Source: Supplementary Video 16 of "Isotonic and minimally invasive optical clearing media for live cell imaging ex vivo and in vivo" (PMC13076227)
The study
The authors develop SeeDB-Live, an isotonic clearing medium containing bovine serum albumin that matches the refractive index outside cells to that of the cytosol, and test it for imaging live cells, organoids, brain slices and mouse brain.

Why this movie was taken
It tests fast one-photon voltage imaging of a mitral cell in an acute mouse olfactory bulb slice (300 µm thick, age P11); the related text describes slices cleared with SeeDB-Live. The voltage indicator Voltron2, labelled with JF549, was introduced by in utero electroporation at E12. Epifluorescence was recorded at 2 kHz (0.5 ms per frame); the printed clock runs from 0.0 to 37.5 ms. Colour is probably −ΔF/F0, bar 0–4% (black/blue low, yellow/white high); the indicator dims on depolarization, hence the minus sign. The outline was clipped by hand from two-photon and epifluorescence images; outside is black. A white circle at upper left marks frames the authors scored as action potential events. Probably a single unaveraged trial. No scale bar; the frames do not label cell parts.

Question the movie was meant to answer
How does the voltage signal vary over time and across the parts of this cell?

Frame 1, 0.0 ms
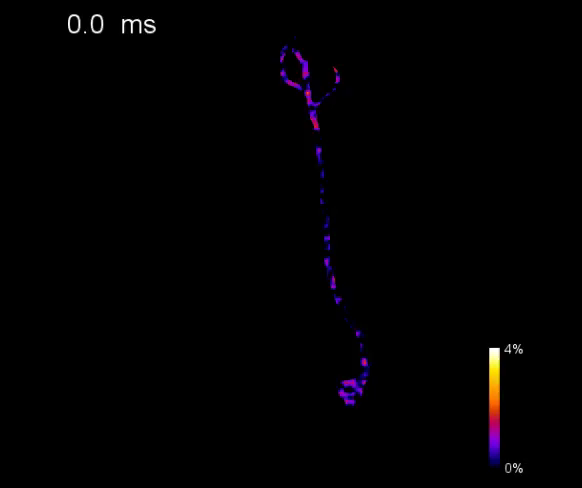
The cell is an olfactory bulb mitral cell, which carries odour input from one glomerulus to the cortex. Going by its shape, the branched end is the tuft, where sensory axons would release glutamate in the intact bulb; a long primary dendrite joins it to the rounded soma at the other end. Lateral dendrites and axon are not evident within the clipped outline. In other recordings, mitral cell spikes usually start near the soma and axon initial segment and travel back up the excitable primary dendrite into the tuft, but strong tuft input can shift initiation to the distal dendrite. Voltron2 sits in the membrane and its JF549 signal dims on depolarization, so a higher mapped value should mean a more depolarized membrane. Sampling every 0.5 ms tests whether spikes and slower potentials can be followed across all these compartments at once.

At this moment the cell is not firing: no event mark is present, and most of the membrane reads about 0–1%. The tuft and adjoining dendrite have patches near 2%, while the mid-dendrite is mostly near zero. The soma averages about 0.4%, with patches near 1%. The tuft may be slightly depolarized by synaptic input, but the patchiness within single branches fits single-trial noise at least as well, since neighbouring membrane should be nearly isopotential.

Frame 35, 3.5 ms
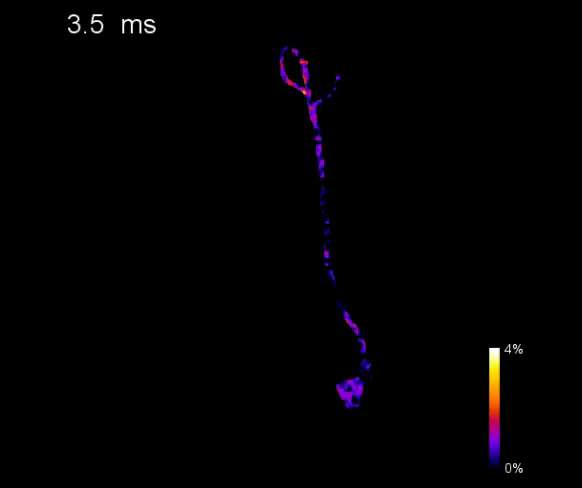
The mitral cell remains below spike threshold, with no event mark and no depolarization sweeping along the primary dendrite. The most consistent change is in the tuft: from about 1.5 ms, the larger branches and their junction with the primary dendrite rise, with spots reaching roughly 2.5-3% at 2.5-3.0 ms, then partly subside by 3.5 ms. The soma does not rise with them. Its average slips from 0.4% to 0.3%, then reaches about 0.55% at 3.5 ms, slightly beyond its earlier flicker, as the tuft is already falling. That last step could be the foot of a spike or noise.

A small glutamatergic EPSP in the tuft could produce the distal pattern, because current spreading toward the soma would be attenuated and slowed as it charges the dendritic and somatic membrane. But the thin side branch fades while its neighbours rise, which a depolarization shared by the whole tuft would not predict. The rise lasts several samples, making local input somewhat more plausible than before, but correlated noise or smoothing could also produce it.

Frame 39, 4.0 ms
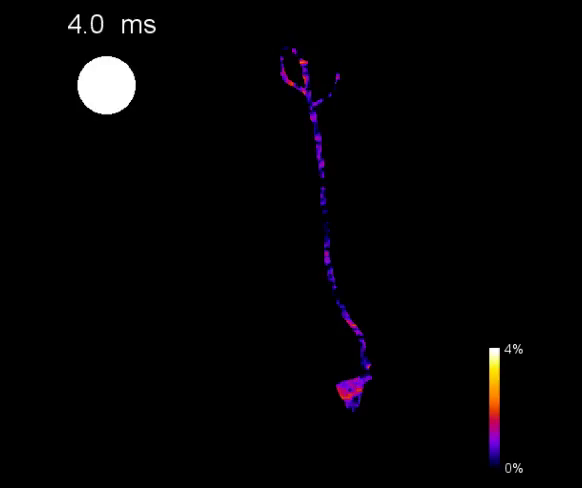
The mitral cell is now probably starting an action potential at its soma end: the event mark appears, and the somatic average climbs from about 0.55% to 0.9%, with patches near 1.7%. This continues the small step at 3.5 ms and is now clearly beyond the earlier flicker. The tuft does not rise with it, and its junction with the primary dendrite drops by about a third to a half. The soma's own junction with the dendrite and the mid-dendrite fill in slightly but stay at or below about 0.4% on average.

This order favours initiation near the soma, probably in the axon initial segment, where dense sodium channels would open and drive current into the soma before the dendrite charges. A spike begun in the tuft should have produced a strong distal signal first. The earlier tuft rise could be an EPSP that helped reach threshold, but that link is unproven. The somatic change is still small: Voltron2's fast response takes about 0.7 ms in cultured neurons (PMC10280807), so it lags a fast upstroke, and one sample catches only part of it.

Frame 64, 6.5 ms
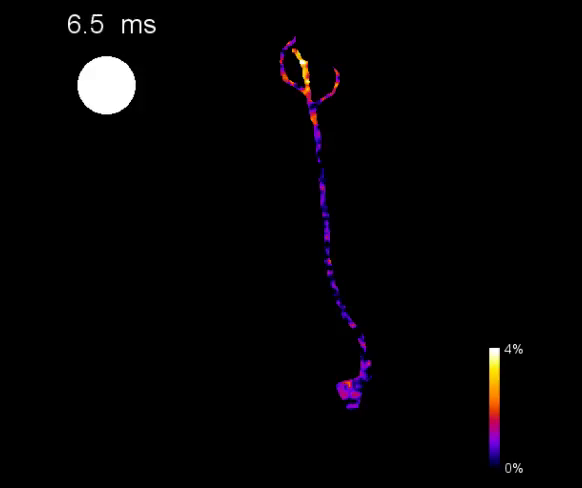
The mitral cell now fires what is best read as an action potential that starts near the soma and backpropagates into the tuft. The soma averages about 1.15% through 4.5-5.5 ms, with patches near 2%, and the primary dendrite fills in along much of its length at 4.5-5.0 ms. The tuft climbs most steeply from 4.5 to 5.5 ms, and by 6.0 ms spots on its central branch near 4%. This time the thin side branch rises too, as a depolarization shared by the tuft predicts. The half-rise comes at about 3.7 ms in the soma, 4.1 ms in the dendrite and 4.9 ms in the tuft, a lag of roughly 1.2 ms end to end. A smoothly travelling front within the dendrite is not resolved.

By 6.5 ms the soma and dendrite are down to roughly half their peaks, probably through potassium-channel repolarization, while the central tuft branch has barely left its peak. Its late start alone could explain this, though slower distal repolarization or a persisting EPSP could add to it. The tuft's larger percentage need not mean a larger voltage, since out-of-focus or non-responding fluorescence can dilute the somatic and dendritic signals.

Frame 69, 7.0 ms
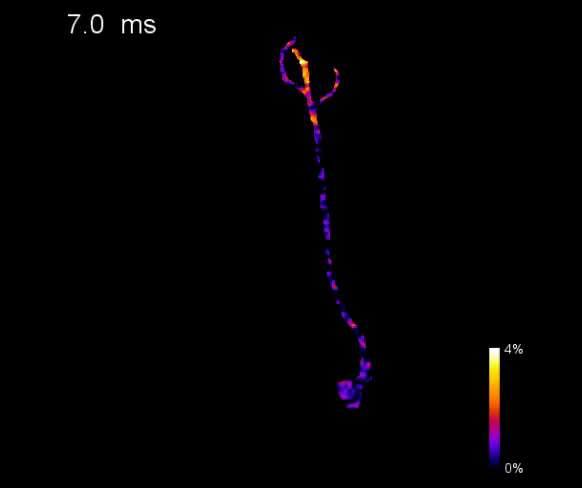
The mitral cell has finished the scored spike and its soma end is back near rest, while the tuft remains depolarized. The event mark goes off after about 3 ms, and the somatic average drops from about 0.7% to 0.4%, its pre-spike range. Much of the primary dendrite averages 0.3-0.5%, so potassium-channel repolarization has probably run most of its course there. Any afterhyperpolarization would be hidden, since the map stops at 0%.

In the tuft, the looping side branch falls by about a third, but spots on the central branch hold at 2.5-3.5%, and a patch of dendrite just below the branch point stays near 2.5%. The tuft peaked about 1 ms after the soma, and 1 ms past its own peak it has lost only about a fifth of its signal, much as the soma had at the same stage. A late-arriving spike is therefore enough to explain the difference so far. A lingering EPSP remains possible, because these regions were also among the stronger ones before the spike, but they may simply report voltage with higher contrast or share slow noise.

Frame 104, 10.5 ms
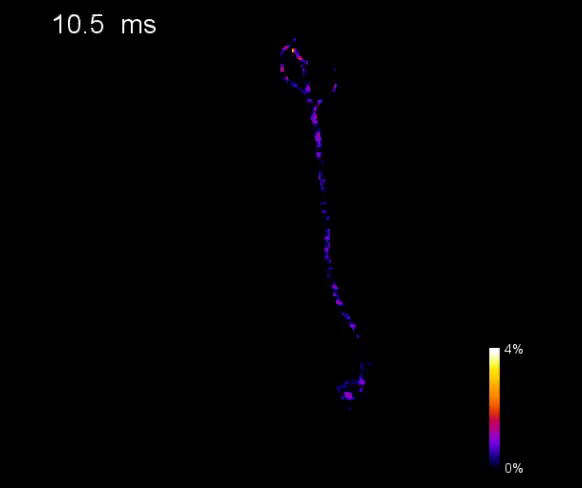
The mitral cell's tuft now repolarizes, following the soma by about 1 ms, with no new spike scored. The central tuft branch falls steeply, losing about two thirds of its signal between 7.0 and 8.5 ms, then drifts down to roughly 0.3%, apart from a spot at its tip. The looping and outlying branches also end lower, though the looping branch rebounds slightly near 9.5 ms.

The tuft signal lasts about 2.6 ms at half height and the soma's about 2.8 ms, so the tuft carries a delayed spike rather than a clearly prolonged one. This weakens both a long-lasting EPSP and slow distal repolarization. A brief AMPA-receptor EPSP, cut short by potassium conductance, remains possible.

The soma flickers around 0.35-0.5% until 9.0 ms, then drops below 0.2%, under its pre-spike level of 0.3-0.4%. Much of the cell now reads lower than at the start, which could be an afterhyperpolarization, though baseline drift such as bleaching correction error could mimic it. A lone mid-dendrite spot at 8.5-9.5 ms is probably noise, because adjoining membrane stays low.

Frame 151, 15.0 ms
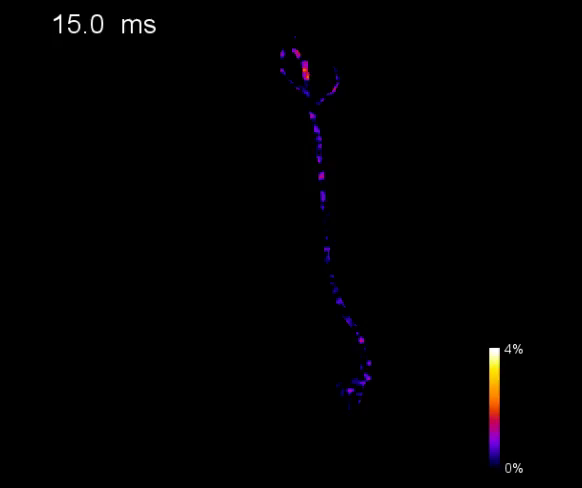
The mitral cell stays subthreshold after its spike: no event is scored, and no depolarization spreads along the primary dendrite. The soma drifts up from about 0.2% to 0.3% at 13.5-14.0 ms, then falls back to about 0.1% by 15.0 ms. A single decaying afterhyperpolarization should have recovered without this second dip, so that reading of the earlier low values is weakened; noise or slow baseline wander explains such small changes as well.

The one late gain is in the tuft, where the central branch roughly doubles, from about 0.5% on average at 13.5 ms to 0.9% at 15.0 ms, with spots near 2-2.5%. A small new EPSP could do this, losing strength on its way to the soma, but the looping branch fades meanwhile, and the upper dendrite rises only briefly, at 14.0-14.5 ms. The same branch was prominent around the spike, so it may instead report small changes or noise more strongly. The gain is far below the near-4% spike response.

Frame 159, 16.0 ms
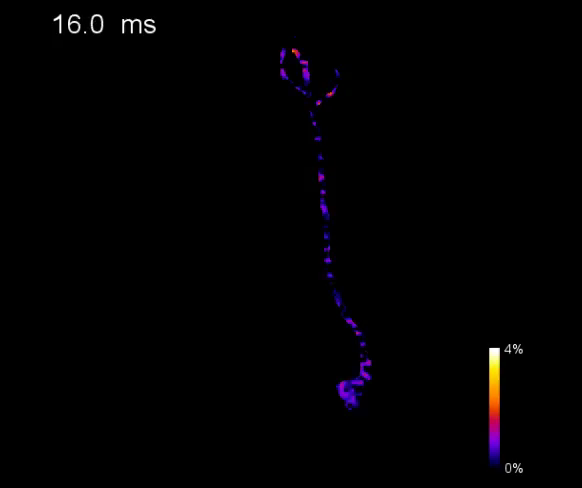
The mitral cell remains below its scored spike threshold, but its soma end begins to depolarize slightly. The somatic average goes from about 0.1% at 15.0 ms to 0.4% at 16.0 ms, filling in from scattered patches, and the adjoining primary dendrite rises with it. Neighbouring compartments moving together is what real membrane voltage should produce, because current flows freely between them. Yet the soma drifted to 0.3% at 14.0 ms without firing, and it is still far short of the 0.9% it read at the first scored onset. It could be the foot of another spike, a subthreshold potential or slow noise.

The tuft shows no matching rise: the central branch falls slightly, while small spots at its tip and on the branch across the fork reach roughly 2-2.5%. This mixed pattern weakens the idea of a new EPSP shared across the tuft, and nothing here shows tuft input driving the somatic rise.

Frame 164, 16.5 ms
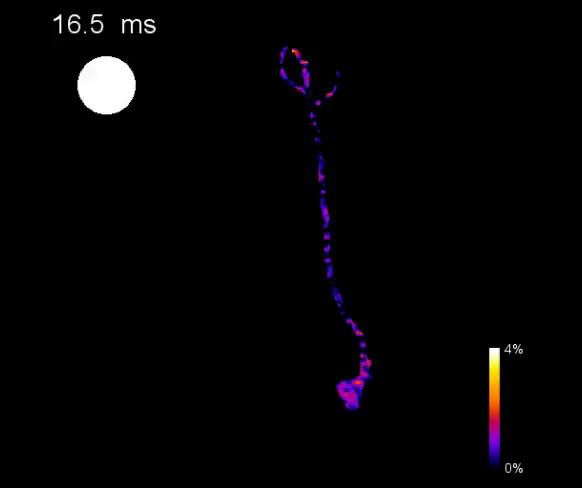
The mitral cell is now probably starting its second action potential, again at the soma end. The event mark returns 12.5 ms after the first onset. The somatic average doubles from about 0.4% to 0.8% as the soma fills in almost throughout, with spots near 2% at its junction with the primary dendrite. The nearest stretch of dendrite doubles too, to about 0.7%, while the mid-dendrite rises only to about 0.4%. This makes the small rise at 16.0 ms more likely the foot of a spike, as sodium channels, probably in the axon initial segment, began driving current into the soma.

The tuft changes less: the central branch only regains the level it had at 15.0 ms, the looping branch does not change, and the branch across the fork does not strengthen. A distally started spike should have raised the tuft first, so initiation near the soma is again favoured. This time no broad tuft rise preceded threshold, which weakens the idea that a large tuft EPSP is needed, though a small one could be missed. Spread into the tuft is still to be shown.

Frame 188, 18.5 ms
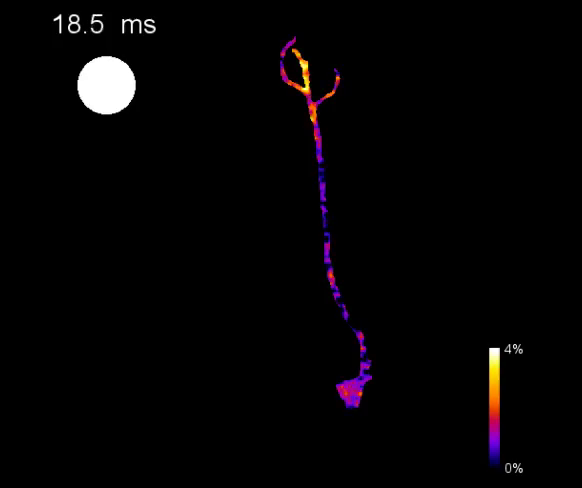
The mitral cell's second action potential now spreads from the soma end into the tuft, much as the first did. The soma averages about 1.1-1.2% from 17.0 to 18.0 ms, with patches near 2%. The primary dendrite fills in modestly over the same samples, while spots on the central tuft branch climb from about 2-2.5% to 3-4%. The looping branch and the one across the fork join last, at 17.5-18.5 ms, as expected if the depolarization spreads through the whole tuft. The half-rise comes at about 16.4 ms in the soma, 16.7 ms in the dendrite and 17.4 ms in the tuft, a lag of about 1 ms, close to the first spike's 1.2 ms.

This repeated order makes chance noise or a coincident EPSP less likely explanations and favours backpropagation. By 18.5 ms the soma begins to fall while the mid-dendrite and tuft are still near their peaks, which a later distal start would produce without any slower repolarization. Tuft input triggered by each spike remains possible. The mid-dendrite's weak signal need not mean a weak spike, since out-of-focus light could dilute it.

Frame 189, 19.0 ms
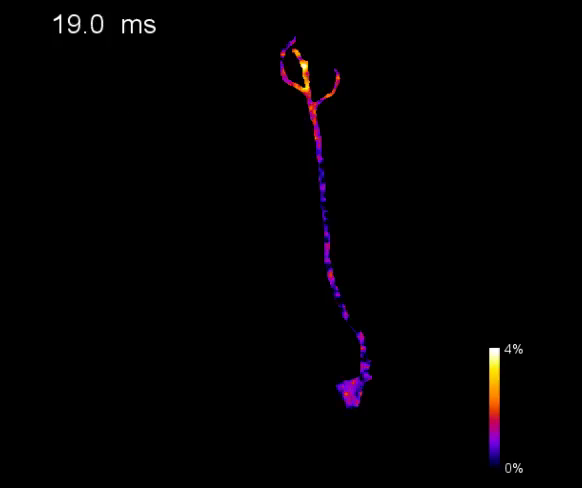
The mitral cell is leaving its second action potential from the soma end, while its tuft stays depolarized. The event mark goes off after about 2.5 ms, slightly sooner than for the first spike, but the somatic average has eased only from 1.1% to 0.8%, with patches near 1.5%. That is about twice what it read when the first mark ended, so somatic repolarization is probably still under way and the mark's end reflects the authors' scoring rather than a return to rest.

The central tuft branch still has spots at about 3-4%, and the looping branch and the one across the fork change little. The primary dendrite just below the fork slips by about a tenth to a seventh, so the distal dendrite may be starting to repolarize, though one sample is within the flicker. The tuft again outlasts the soma, as its later start predicts; slower distal repolarization or spike-triggered synaptic input would look similar at this stage.

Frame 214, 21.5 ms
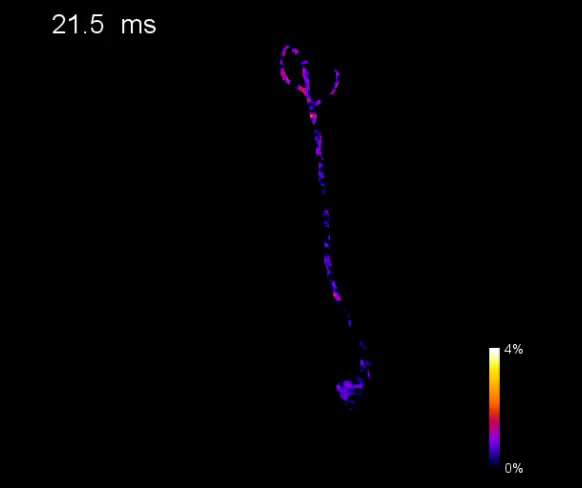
The mitral cell completes its second action potential, repolarizing from the soma end first and the tuft last. The somatic average falls from about 0.8% to 0.3% by 20.5 ms, and the lower primary dendrite thins out with it, while the stretch nearer the tuft holds on until about 21.0 ms. The central tuft branch still has spots near 3-4% at 20.0 ms, then drops to about 0.5% by 21.5 ms, roughly 5 ms after the somatic onset. At half height the whole tuft signal ends about 1 ms after the soma's, and it also began about 1 ms later, so both last about 2.8 ms. The lag again looks mainly like a delayed arrival. The central branch alone lasts slightly longer, about 3.2 ms, so a little slower repolarization or brief spike-triggered input there is not excluded.

The looping branch holds up until 20.5-21.0 ms and so briefly outlasts the central one; noise in thin membrane could explain this. Parts of the soma again read zero after a spike, which modestly revives an afterhyperpolarization, but the map's floor hides its depth and baseline drift remains possible.

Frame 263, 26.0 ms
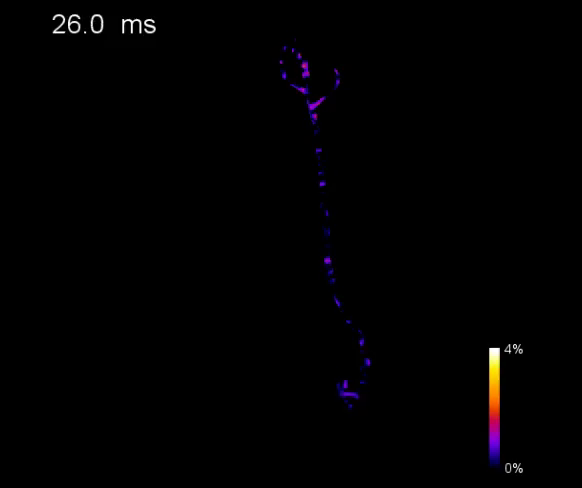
The mitral cell rests between spikes: no event is scored, and no depolarization spreads between soma and tuft. The soma thins from an average of about 0.3% to just over 0.1% by 26.0 ms, with only a few strips above zero, and most of the primary dendrite reads near zero. Isolated dendritic spots of about 1% come and go, but adjoining membrane does not follow, so they are probably noise rather than local spikes. The tuft has also settled, averaging 0.3-0.4%. The base of the looping branch rises to about 0.9% at 24.0-24.5 ms and the fork reappears slightly at 25.5-26.0 ms, but neither spreads.

The soma read similarly low, about 0.1-0.3%, in the same period after the first spike, so this does not show a deeper or longer afterhyperpolarization from potassium conductance summing over two spikes. Any such undershoot would be hidden by the 0% floor. Uncorrected bleaching would raise this inverted signal, so it cannot explain the low level, but overcorrection or slow baseline drift could.

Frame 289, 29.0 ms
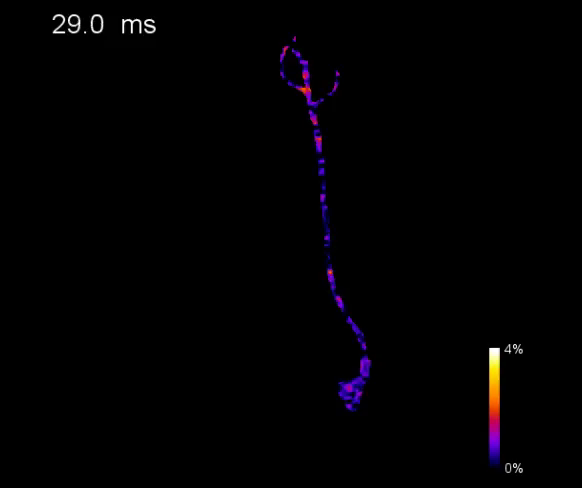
The mitral cell begins to depolarize at both ends over the last millisecond, still with no event scored. The somatic average recovers only from about 0.15% to 0.25% between 26.5 and 28.5 ms, which is within its flicker, then steps to 0.4% at 29.0 ms as its junction with the primary dendrite fills in. The tuft moves slightly earlier: the base of the looping branch climbs from about 0.3% at 28.0 ms to 0.8% at 28.5 ms and 1.3% at 29.0 ms, with spots near 2-2.5%, and the dendrite just below the fork rises too. The rest of the dendrite rises less, and stretches of mid-dendrite still read near zero.

The rise is steeper than the slow drift before it, so it could be the foot of another spike. An afterhyperpolarization wearing off, persistent sodium current or steady input could each bring the cell back toward threshold. Because several compartments rise together, spot noise explains it poorly, although baseline drift could lift them all. The earlier, stronger distal signal leaves tuft input possible. The previous spikes began 12.5 ms apart; that interval has now just been reached without a third being scored.

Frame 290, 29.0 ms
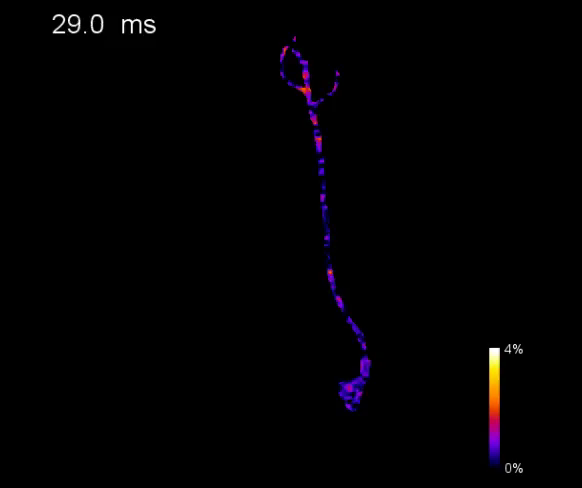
The mitral cell shows no new change, because the clock still reads 29.0 ms and the voltage map is the same in soma, primary dendrite and tuft. This is the same 0.5 ms sample shown twice, so it can't tell us whether the membrane is holding steady, still drifting toward threshold or about to fire. No event is scored.

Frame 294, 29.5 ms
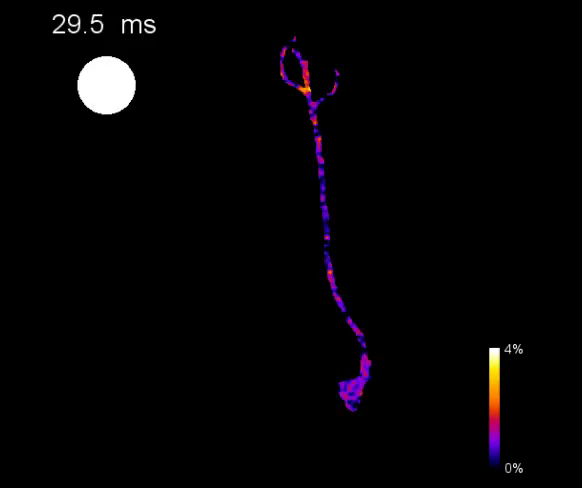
The mitral cell is now probably starting its third action potential, and this time the soma and tuft depolarize within the same sample. As the event mark returns, the somatic average climbs from about 0.4% to 0.7%, and its junction with the primary dendrite nearly doubles. The mid-dendrite gaps partly close, to about 0.55% on average, so the rise just before the mark was probably, at least in part, the foot of this spike. The central tuft branch reaches about 1.5-2.5% in spots, with nearly 3% where the looping branch joins it.

The near-simultaneous rise leaves the initiation site less clear than for the first two spikes. A somatic start could look like this if spread takes less than a sample, but tuft input may have contributed, since that junction rose a sample before the soma did.

The onset comes 13.0 ms after the second, close to the earlier 12.5 ms, giving about 80 Hz. Regular spontaneous firing of mitral cells in mouse slices was only 1-8 Hz in one study (PMC11275187), so this cell is probably strongly driven or bursting. In rat mitral cells, recovery after each fast afterhyperpolarization helps sustain bursts (PMC8982644). Two intervals are too few to show that here.

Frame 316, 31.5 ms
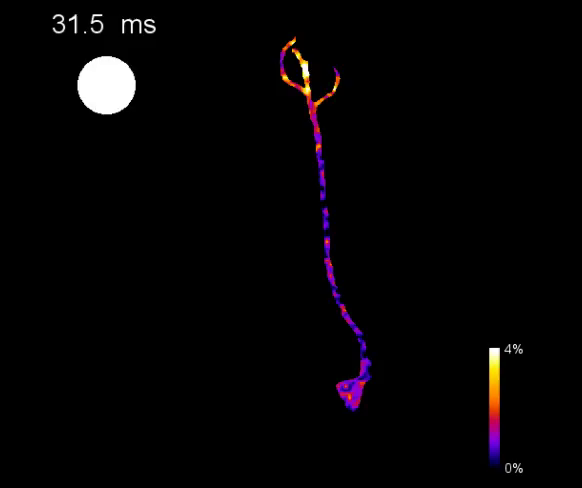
The mitral cell's third action potential now involves soma, primary dendrite and tuft, and repolarization is again beginning from the soma end. The soma averages 1.0-1.1% at 30.0-31.0 ms, while the central, looping and opposite branches of the tuft all climb from 30.0 ms, as a shared depolarization predicts. The central branch peaks at 31.0-31.5 ms, 1.5-2 ms after the mark, much as in the earlier spikes. The half-rise in the tuft, however, follows the soma's by only about 0.3 ms, against 1.2 and 1.0 ms before. Backpropagation remains possible, but with the tuft already raised beforehand, the initiation site cannot be placed.

By 31.5 ms the soma's junction with the primary dendrite has dropped from about 1% to 0.6% and the mid-dendrite is starting to fall, probably as potassium channels open. Part of the looping branch is fading too, yet the central branch holds at the 4% ceiling over a longer stretch than before. The dendritic and tuft averages peak higher than in the first two spikes, while the soma's does not. Added tuft input or potassium-channel inactivation during repetitive firing could enlarge the distal response, but baseline drift could too, and the ceiling hides its true size.

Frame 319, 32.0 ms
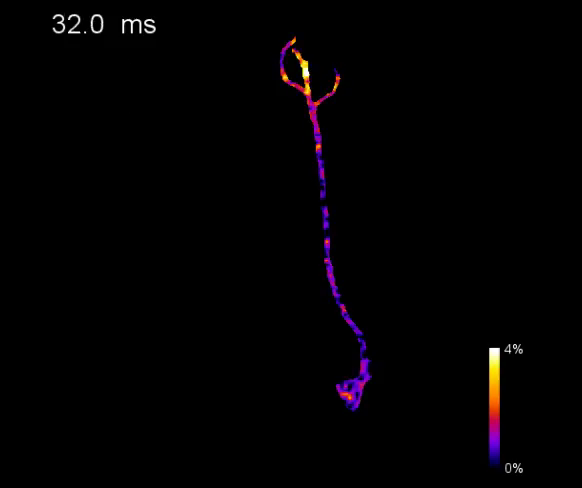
The mitral cell is ending its third action potential with the soma repolarizing ahead of the tuft, which stays depolarized. The event mark goes off about 2.5 ms after onset, as for the second spike. The somatic average eases from about 1% to 0.8% and gaps near zero open. A strip near 2% persists in one part of the soma, probably as noise, because a compact soma should be nearly isopotential. The primary dendrite falls only slightly and still reads more than half its peak along most of its length.

The tuft is perhaps just past its peak: the branch across the fork and the base of the looping branch slip by roughly 0.5%, and the central branch's ceiling-level stretch shortens, though its middle still reads about 4%. A slight decline shared by all three branches hints that distal potassium conductance is taking hold, but one sample is close to flicker. As after the earlier spikes, the tuft's later peak could account for its outlasting the soma, without excluding spike-linked synaptic input.

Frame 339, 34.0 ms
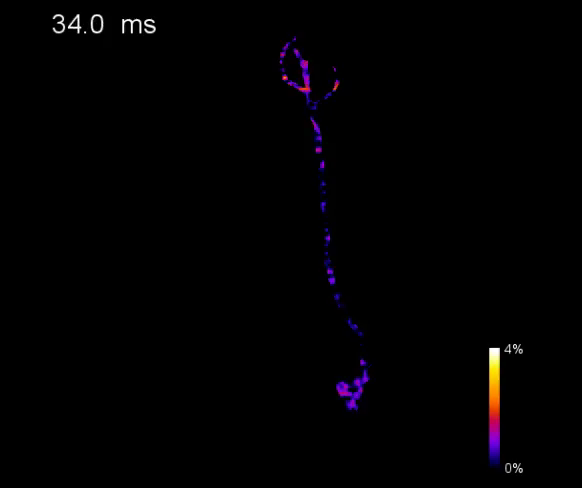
The mitral cell completes its third spike as the tuft repolarizes slightly after the soma, with no new event scored. Spots on the central tuft branch fall from about 4% at 32.0 ms to 2.5% at 33.0 ms, and the branch fades to roughly 0.7% at 34.0 ms, 4.5 ms after onset. The earlier spikes' tuft signals ended on a similar schedule. At half height the tuft signal again lasts about 2.8 ms and ends only about 0.4 ms after the soma's. The larger distal response was therefore not prolonged, which weakens both potassium-channel inactivation and a lingering EPSP as its cause. Spots near 2% outlast it on the looping branch and the one across the fork, probably noise in thin membrane.

The primary dendrite breaks up toward zero. The soma levels off at an average of 0.45-0.5%, above its usual level between spikes, so no afterhyperpolarization is evident there yet. The strip in the soma, which I called noise, faded gradually until 33.5 ms, so it may instead be membrane reporting the same decay with better contrast, or slow or smoothed noise.

